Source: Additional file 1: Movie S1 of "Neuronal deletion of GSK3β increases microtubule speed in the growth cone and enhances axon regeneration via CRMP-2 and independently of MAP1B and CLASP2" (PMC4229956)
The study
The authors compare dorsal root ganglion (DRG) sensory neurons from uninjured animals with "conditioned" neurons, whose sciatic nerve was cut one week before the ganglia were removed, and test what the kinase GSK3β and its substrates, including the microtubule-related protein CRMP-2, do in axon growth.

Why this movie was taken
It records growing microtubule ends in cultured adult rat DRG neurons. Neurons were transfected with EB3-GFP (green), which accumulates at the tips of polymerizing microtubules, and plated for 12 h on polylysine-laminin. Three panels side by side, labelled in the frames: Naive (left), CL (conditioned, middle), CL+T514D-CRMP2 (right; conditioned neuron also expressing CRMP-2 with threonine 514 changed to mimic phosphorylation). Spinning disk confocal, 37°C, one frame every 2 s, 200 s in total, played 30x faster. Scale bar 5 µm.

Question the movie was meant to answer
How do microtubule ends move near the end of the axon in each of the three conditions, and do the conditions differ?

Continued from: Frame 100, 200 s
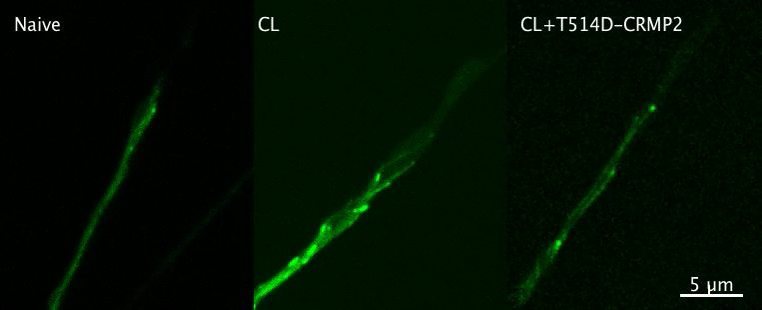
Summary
Microtubules support axon growth by adding tubulin at their plus ends. EB3-GFP marks growing ends but here also lights the shafts, so movement identifies growth and a retreating shaft identifies shortening. In the conditioned axon, splayed microtubules ran forward, paused and failed independently. Its first leading run covered about 1.5 µm by 36 s and was lost by 40 s. The next front then advanced over 7 µm between 40 and 95 s, about 0.14 µm/s, although two ends met on that track at 63-67 s. It was lost at 105 s, with its shaft drawing back; convoys advanced by 133 s, and distal signal fell back by 162 and 188 s, with refilling from behind at 200 s. The T514D axon had fewer ends, growing at about 0.05-0.07 µm/s, up to 0.1 µm/s. Two ran 3-4 µm (0-50 and 46-107 s), and a rear end crept about 4.5 µm from 85 to 197 s. After spots were lost, T514D strands visibly shortened and sometimes relit at the shortened end (57-93, 135-145, 188-200 s), which favours catastrophe and rescue. Its front lay almost 5 µm behind its start by 87 s and stayed behind it. Naive ends crept at about 0.02-0.08 µm/s, one for nearly 2 µm (75-109 s), and stopped at the bundle's tip. Some losses, such as T514D at 131 and 176 s and naive at 85 s, look like focus shifts, and all three axons dim with time.

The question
The movie answers this partly. The conditioned axon's ends are the most numerous and fastest, with bursts of 0.1-0.25 µm/s (28-36, 46-57, 77-95 and 117-133 s), although its front ends no farther forward than it began. Naive ends creep slowly up to a fixed limit at the bundle's tip (compare 0, 87 and 156 s). T514D ends are slower but persistent, and the front is repeatedly lost to shortening, so the mimic reduces rather than abolishes advance in this axon. That fits phospho-mimetic CRMP-2 opposing the conditioned state. The same study's longer recording, again one axon each, points the same way: over 770 s the conditioned axon extends most, the T514D axon less, and the naive axon hardly at all. However, each condition here is one axon, expression levels are unknown, and there is no conditioned axon expressing wild-type CRMP-2, so cause is not shown.

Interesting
1. Conditioned ends slow where strands converge or leave the bundle, then move off together (117-133, 182-200 s). Crowding or local stabilizers might make these pause sites. Moderately sure; chance overlap is possible. Kymographs from many axons, with super-resolution imaging of the tracks, could test whether pauses recur at fixed sites.

2. A conditioned microtubule end appears to cross between strands, then vanishes as a spot brightens on the kinked strand, where one had already lit at 83-85 s (77-95 s). Ends might probe and switch tracks, perhaps bending neighbours. Low confidence, because one buckled or turning microtubule could look the same. Faster volumetric imaging with labelled tubulin would separate growth from buckling.

3. The conditioned microtubules stay splayed while the naive bundle stays mostly compact. Looser crosslinking might free ends to advance, or active growth might spread the strands. Sure of the difference here, unsure that conditioning causes it. Measure spread across many axons, and suppress growth with low-dose nocodazole to see whether splaying persists.

